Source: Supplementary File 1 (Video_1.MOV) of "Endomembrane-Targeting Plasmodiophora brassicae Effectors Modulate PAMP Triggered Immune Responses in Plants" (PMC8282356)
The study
The authors pick candidate effectors, proteins the pathogen is thought to secrete into plant cells, express them in Nicotiana benthamiana leaves, and ask where in the cell they go and whether they alter induced cell death.

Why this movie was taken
It follows one candidate, PbPE17 (three ankyrin repeats and a predicted BTB domain), in living leaf epidermal cells. It lacks its signal peptide, carries GFP at its C-terminus (green) and is driven by the 35S promoter. Red is mCherry-HDEL (CD3-959), a marker of the endoplasmic reticulum (ER), which shows the cortical ER pattern. Yellow is where green and red overlap. Both were introduced by Agrobacterium; cells were imaged 2-3 days later on a confocal microscope (40x water objective). No drug or stress treatment is mentioned. Single merged panel, 20 frames; in the first frame the upper part shows almost only green, reason not stated. Frame interval and scale are not given.

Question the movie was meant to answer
How is the green protein distributed relative to the red ER marker, and does this change over time?

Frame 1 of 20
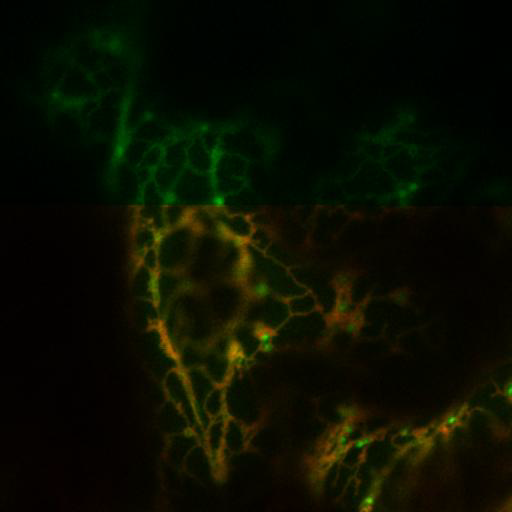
These are leaf epidermal cells, in which a large central vacuole usually presses the cytoplasm into a thin layer beneath the plasma membrane. The cortical ER lies there as tubules joined at three-way junctions, with sheets and thicker strands; in plant cells, actin and myosin normally keep it remodelling and carry organelles along it. mCherry-HDEL reports the ER lumen, where the HDEL signal retains it. PbPE17-GFP lacks its signal peptide, so it is probably made in the cytosol and, if it binds ER, would be expected on the cytosolic face; overlap at this resolution cannot tell the two sides apart. The movie asks whether it follows the ER and stays there.

In this image the ER is an intact polygonal network, and PbPE17-GFP follows much of it, overlapping the marker along strands and fine tubules. PbPE17-GFP also concentrates in compact bodies on or beside the ER that contain little marker, especially along the strand at lower right. These could be Golgi, other organelles or clusters of overexpressed protein; one frame cannot decide. In the upper region only the PbPE17-GFP channel is drawn, ending at a straight edge, so this is a display or file fault and neither marker-free ER nor a marker-off control. The image is a copy of frame 10, so it does not show the cell's starting state.

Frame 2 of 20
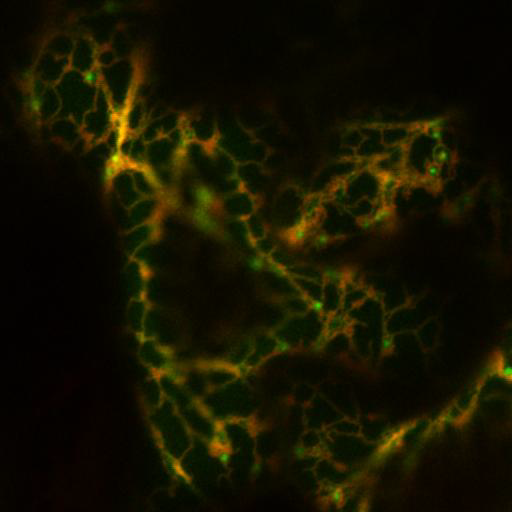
The cell's ER here is an open polygonal network with a thick bright strand at upper left and another at lower right, and PbPE17-GFP follows the marker along both and along fine tubules. A chain of small polygons lines the left margin, and a cross-strand runs below the dark central opening. None of this can be read as remodelling since frame 1, because frame 1 is an out-of-order copy of frame 10; the true sequence probably begins here.

mCherry-HDEL now labels the upper network as well, overlapping PbPE17-GFP. Faint PbPE17-GFP also fills many mesh openings well above the level outside the cell, which suggests a cytosolic pool or out-of-focus light.

GFP-rich, marker-poor bodies sit on or beside the ER; whether they move cannot be told from this frame. At upper right, one body has a low marker level at its centre and marker-labelled ER around it, as expected of an organelle sitting in a gap of the network; in Arabidopsis, Golgi stacks occupy such ER cavities [PMC7322076]. Next to it, a small ring carries both proteins and has another GFP-rich body on its rim, so it could be ER curled around an organelle.

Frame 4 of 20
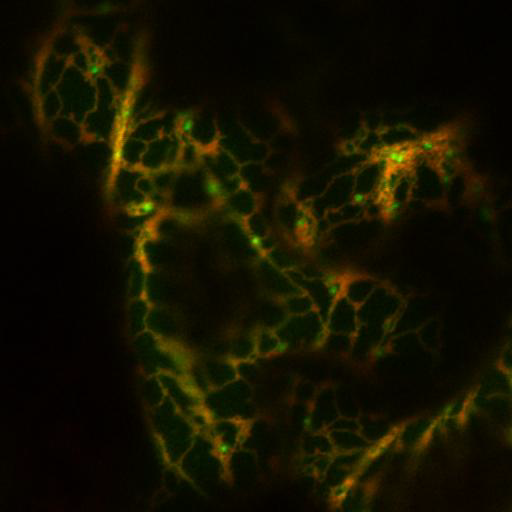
The ER is remodelling unevenly, with stable and fast-changing regions close together in the cortex, and PbPE17-GFP follows the marker in both. In the upper-right patch, the open mesh condenses into a dense mass, which then shifts and changes shape, leaving long, sparse tubules beside it. Streaming probably gathers and pulls the membrane there, though a focus shift could contribute. In the central patch, tangled tubules give way to a small sheet-like junction with larger polygons around it. By contrast, a widened junction and a neighbouring polygon at upper centre persist throughout. They may be held at anchor sites, as ER–plasma membrane contacts do in other plant cells.

The GFP-rich bodies also differ: those at upper left and in the lower strand cluster stay almost in place, one moves a little way along the diagonal strand, and those in the condensing patch line up and then spread out. This mixture would suit Golgi bodies, which stop and go in plant cells, but does not identify them.

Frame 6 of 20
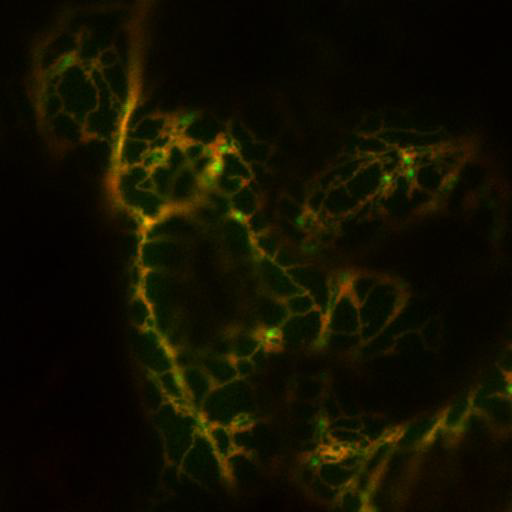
The cortical ER gathers in one place while it spreads in another, and PbPE17-GFP follows it both ways. The dense upper-right mass shrinks, then opens into long tubules converging near a few GFP-rich bodies. That patch loses over a third of its total marker signal and about a third of its PbPE17-GFP, so membrane has also left it or gone out of focus, and has not simply spread. Finer tubules beside the lower-right strand draw into a new compact patch. Along the left margin, polygons and a broad, diffuse band give way to a thinner, straighter strand, probably ER pulled along actin bundles, though a focus shift could sharpen it. The central junction and diagonal strand largely persist.

On that diagonal strand, what is probably one GFP-rich body makes a short step along the ER and then nearly stops. The upper-left body shifts too, and the one by the lower-left strand is no longer visible, so the "stationary" bodies in my last note were probably only pausing. This favours Golgi-like stop-and-go movement over fixed aggregates, although mobile clusters remain possible. Near the centre, marker-rich ER accumulates around another body, yet the body stays GFP-rich, keeping the two pools distinct.

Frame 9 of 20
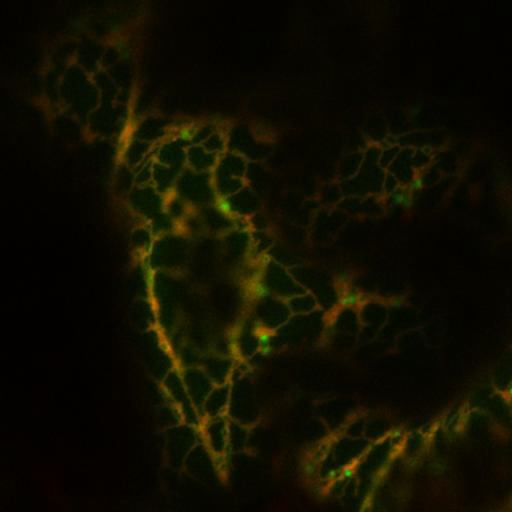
The cell is moving thick ER strands quickly while parts of its fine cortical mesh hold still, and PbPE17-GFP stays with the marker in both. The blurred band arching from the left margin curls into a hook, then breaks into patches. In the last step, a similar band appears along the opposite side of the central opening. Their softness suggests cytoplasmic strands just below the cortex, probably carried by actin-myosin streaming, although part of this could be strands crossing the focal plane. The tubule polygons beside the new band and a short spur at upper centre barely move, supporting local anchoring.

Elsewhere, the converging tubules at upper right relax into open polygons, the compact patch at lower right opens into strands, and the right-central loop collapses into a thick junction, now with a GFP-rich body. The upper-right and upper-left networks lose about a third of both signals while the lower-right network stays as bright, so they are probably leaving the focal plane; uniform bleaching would dim all three.

The body at the diagonal strand's upper end lingers, while a nearby pair disappears within one frame, and a new body appears beside the new band. Near the centre, the marker-rich ER that surrounded one body now lies beside two, again separating the pools. Mobile clusters remain possible.

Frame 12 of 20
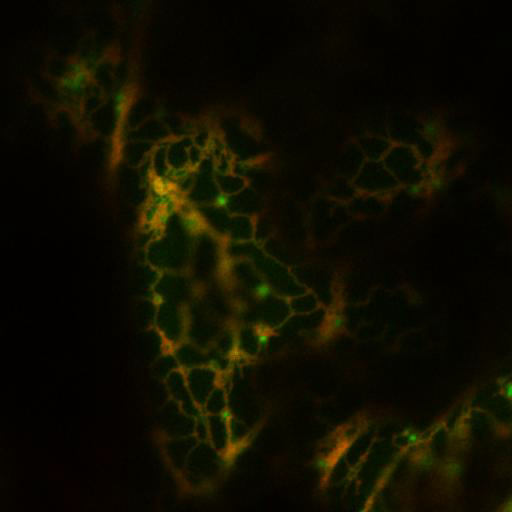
The cell redistributes its ER along the left margin: the thick strand thins to a single beaded tubule with small polygons below, while marker-labelled membrane gathers at the upper left. This mass begins as a small tangle and enlarges sharply in the last step, joining a soft band that crosses the central opening. Streaming probably delivers the membrane, although a focus shift may add to it. PbPE17-GFP gathers with the ER and also brightens in gaps within the mass, which fits some protein in cytosol trapped between tubules.

Three GFP-rich sites show strong local holding. The thick strand through the upper body dissolves to fine tubules, and the soft band moves off the central body, yet both bodies barely move; a third stays under its marker-rich cap, though its companion disappears. They are probably tethered to the remaining tubules or the cortex, so they need not travel with the membrane beside them. Bodies along the lower-right strand, however, change places from frame to frame. Paused Golgi fit this mixture, but tethered protein clusters remain possible.

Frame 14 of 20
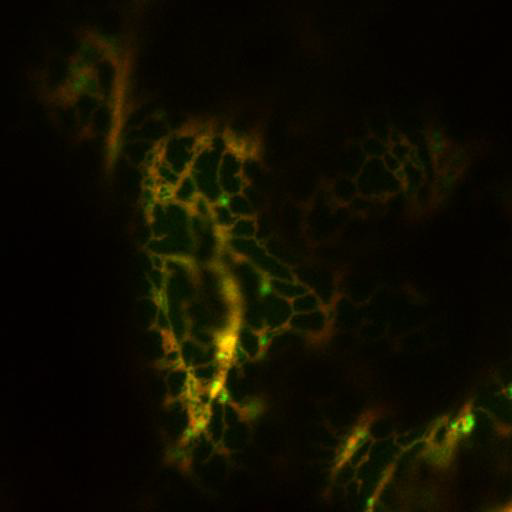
The cell's dense ER shifts from the upper left to the lower centre, and PbPE17-GFP stays with the marker. The upper-left mass opens into polygons while parallel tubules and a thicker strand assemble lower down. In the last step, a bright strand runs from the central opening into the lower network, whose polygons collapse into a tangle. Streaming probably bundles and carries ER along actin, though the source of this membrane cannot be traced and focus may contribute. Both signals brighten together, suggesting denser membrane rather than selective PbPE17-GFP recruitment.

The three held GFP-rich bodies still barely move. One loses most of its marker-rich cap yet stays at a small tubule junction, so the cap is not what holds it. Other bodies appear along the new strand, perhaps carried there with the ER. On the lower-right strand, a compact GFP-rich body gives way to a ring-like cluster, possibly several bodies gathered or protein around another organelle. Golgi and protein clusters both remain possible.

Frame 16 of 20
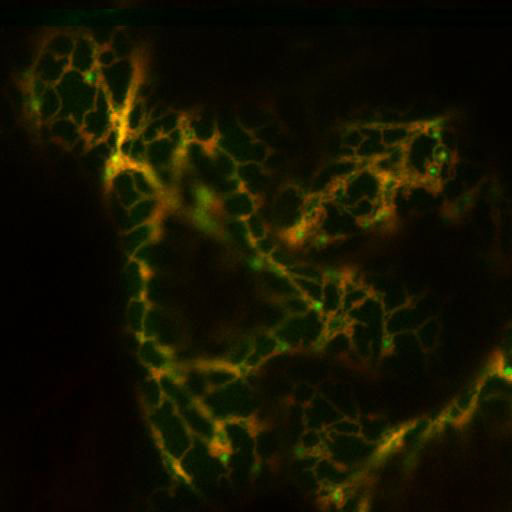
Over the first step, the cell consolidates its thick central ER strand into a continuous band bordering the opening, while the lower tangle opens into loops and a short, bright strand. PbPE17-GFP follows the marker, and several GFP-rich bodies gather at the band's base, probably carried in by streaming. Two of the three held bodies stay put. The upper one is now seen only lower down, if it is the same body, so its hold was temporary. The ring-like cluster on the lower-right strand disperses, so it was no lasting structure.

The second step tells us nothing new about the cell. Frame 16 is a repeat of frame 2, identical except for a strip along the top edge where the marker is not drawn, so the apparent widening of the opening and the crisp outer networks are not a response, a return to an earlier state or a refocusing. One time point has probably been replaced by this copy. The real state of the ER and the bodies is therefore last seen in frame 15, with the band in place and the central and lower held bodies still near their sites.

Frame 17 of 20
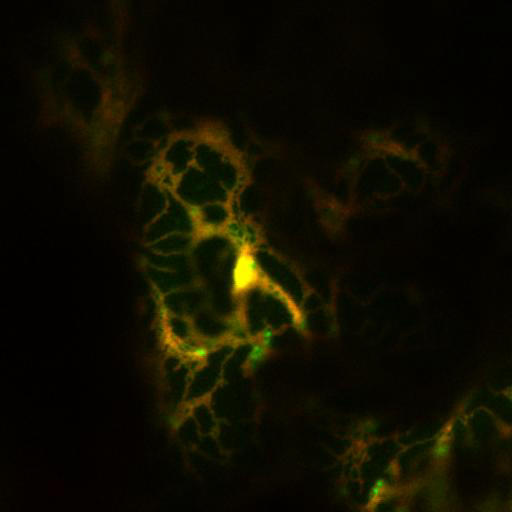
Since frame 15, the last frame showing the cell at this stage, it has gathered ER into a dense mass carrying both mCherry-HDEL and PbPE17-GFP. The mass lies on the border of the vacuolar opening, close to where the thick central band ran, and thick strands run from it into the surrounding ER. The central region as a whole holds about the same amount of each signal as before, though clipping hides some, and the outer networks keep their brightness and sharpness. This favours ER drawn together from the band, probably by streaming along actin, over a change of focus, but the intermediate step is missing because frame 16 is a copy. The arrangement suggests cytoplasmic strands meeting at an ER-rich hub. It could also be an overexpression-induced ER body or ER beside the nucleus; no nuclear outline is visible to decide.

Both signals are saturated in the mass, so its overlap cannot show whether PbPE17-GFP is enriched there. The unsaturated strands are better evidence: PbPE17-GFP still follows the marker along them. The fine polygons beside the diagonal tubule are largely gone, yet a GFP-rich body remains at the lower held site by the opening and is probably the same one, with a group just below it. Another sits at the edge of the mass.

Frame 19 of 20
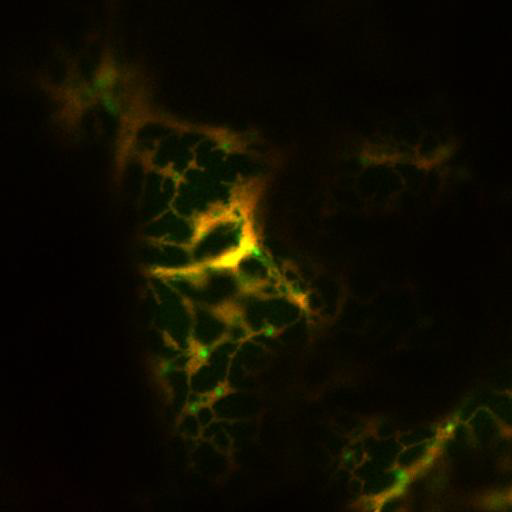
The cell draws its dense ER mass out into strands, so the mass behaves as deformable, ER-rich cytoplasm. It first lengthens along its strand, then bends into an arm reaching the left margin, while the thick lower-left band breaks into patches and tubules. This weakens the discrete ER body and perinuclear readings in my last note. Streaming along actin probably pulls it out, although focus may contribute. PbPE17-GFP follows the marker in the unsaturated parts of these strands.

GFP-rich bodies again differ. Two along the lower band hardly move as the ER around them is rebuilt, and one of these is at the held site noted before. Another stays against the reshaping mass. A pair appears in the lower network, then separates, one staying near its junction. This still fits paused and moving Golgi, without excluding tethered clusters.

Small round gaps lie within and beside the thick strands. In most of them the marker falls further than PbPE17-GFP does, so the ER lumen is excluded while some PbPE17-GFP remains in or around the gap. They are probably organelles or pockets of cytosol enclosed by ER, and the video's colour detail is too coarse to say whether PbPE17-GFP coats their surface.

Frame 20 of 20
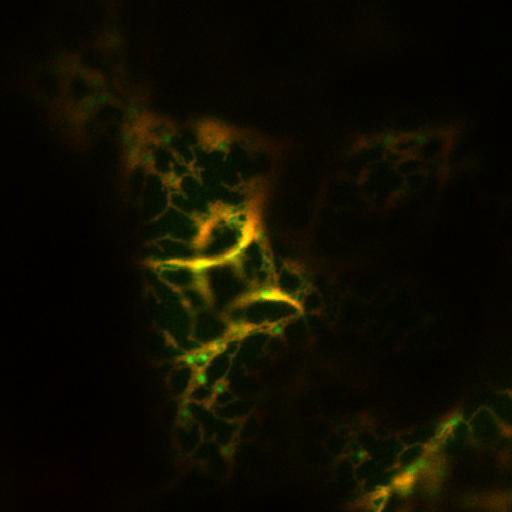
The cell finishes drawing out its dense ER mass: the bulge is gone, leaving a thin, curved strand to the left margin, with a second arched strand below it. The thin tubule under that arch has become a thick strand joining the lower network. Streaming probably redistributes the membrane along actin, although its route cannot be traced. This further weakens the ER-body and perinuclear readings. The upper-left tubule junction barely moves, again fitting local anchoring.

Several GFP-rich bodies now gather where the thickened strand enters the lower network, while one beside that strand and another just below hardly shift. The body that sat against the mass is no longer there; one on the new arch could be the same.

Across the movie, PbPE17-GFP follows the ER marker through repeated remodelling, with no lasting shift away from it. The marker-poor bodies also recur throughout and behave like Golgi. In the study's companion movie, in other cells, most spots of the cis-Golgi marker GmMan1-mCherry also carry a local peak of PbPE17-GFP, so many of these bodies are probably Golgi, although individual ones here are unidentified and some clusters remain possible.

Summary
In these leaf epidermal cells, cortical ER forms tubules, polygons and thick strands, probably reshaped by tubule growth and fusion and by actin-myosin streaming. The frame interval is not given, so times are frame numbers. Two frames are out of place: frame 1 is a copy of frame 10 with the marker missing from its upper part, and frame 16 repeats frame 2. The usable sequence is frames 2–15 and 17–20, which change smoothly apart from one missing step. In frames 2–6 the upper-right ER condensed and then opened into long tubules. The outer upper networks also faded through about frame 9 while the lower-right network did not, probably a slow focus or tilt change. By frames 9–12 thick strands had moved and membrane had gathered at the upper left, yet polygons beside the diagonal tubule stayed recognisable from about frame 6 to frame 14. By frames 14–15 dense ER lay along a central band and lower down. By frame 17 ER had gathered into a dense mass near that band, and by frame 20 it had been drawn into curved strands. PbPE17-GFP followed the ER throughout and also concentrated in bodies carrying little mCherry-HDEL, some mobile and some held in place for many frames.

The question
The movie answers this partly. PbPE17-GFP overlaps mCherry-HDEL along strands and fine tubules, with a fine-structure correlation of 0.75–0.83 in every frame from 2 to 20 and none when one channel is displaced. It also forms separate marker-poor bodies. Locations change as the ER is remodelled, but I see no lasting shift of PbPE17-GFP off the ER. The marker-free part of frame 1 is not a laser-off control, because the marker is present in the same image at frame 10; it cannot exclude bleed-through. The marker-poor bodies show that the GFP channel is not simply a copy of the marker. Overlap in frame 17's saturated mass is uninformative. The movie cannot separate binding to the ER surface from cytosol surrounding it, identify individual bodies, or give rates. The companion movie helps with the bodies: 87–94% of cis-Golgi marker spots there coincide with a local PbPE17-GFP peak, against 18–20% at displaced positions, and about half of the PbPE17-GFP peaks lie on a Golgi spot.

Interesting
First, GFP-rich bodies can be held while the ER around them is rebuilt. One site beside the central opening keeps a body from frame 9 to frame 19, drifting by about one body width in total, while its marker-rich cap and the neighbouring polygons disappear; another holds from frame 9 to frame 14. Golgi tethered to ER would fit, since Golgi bodies are physically connected to ER tubules in leaf epidermal cells [PMC5853478] and ER remodels around fixed nodes [PMC7094074]. That it is one body across the missing step is likely but unproven (moderate confidence). Continuous timed imaging with Golgi and ER–plasma membrane contact markers would test this. Brefeldin A should redistribute true Golgi, whereas protein clusters might persist.

Second, the ER-rich mass of frame 17 becomes strands by frame 20. I am fairly confident that it deforms. The central region's total signal and the outer networks' sharpness barely change as it appears, which favours gathering over a focus change, but its formation falls in the missing step and may depend on overexpression. Z-stacks, latrunculin B, a nuclear stain and marker-only cells would separate these possibilities.

Third, PbPE17-GFP faintly fills mesh openings and remains in most small round gaps where the marker drops out (frames 17–20). A small ring in frame 2 carries both proteins. PbPE17-GFP could share a cytosolic pool, coat organelles, or both (low confidence). Free GFP, organelle markers, photobleaching recovery and membrane fractionation would help.

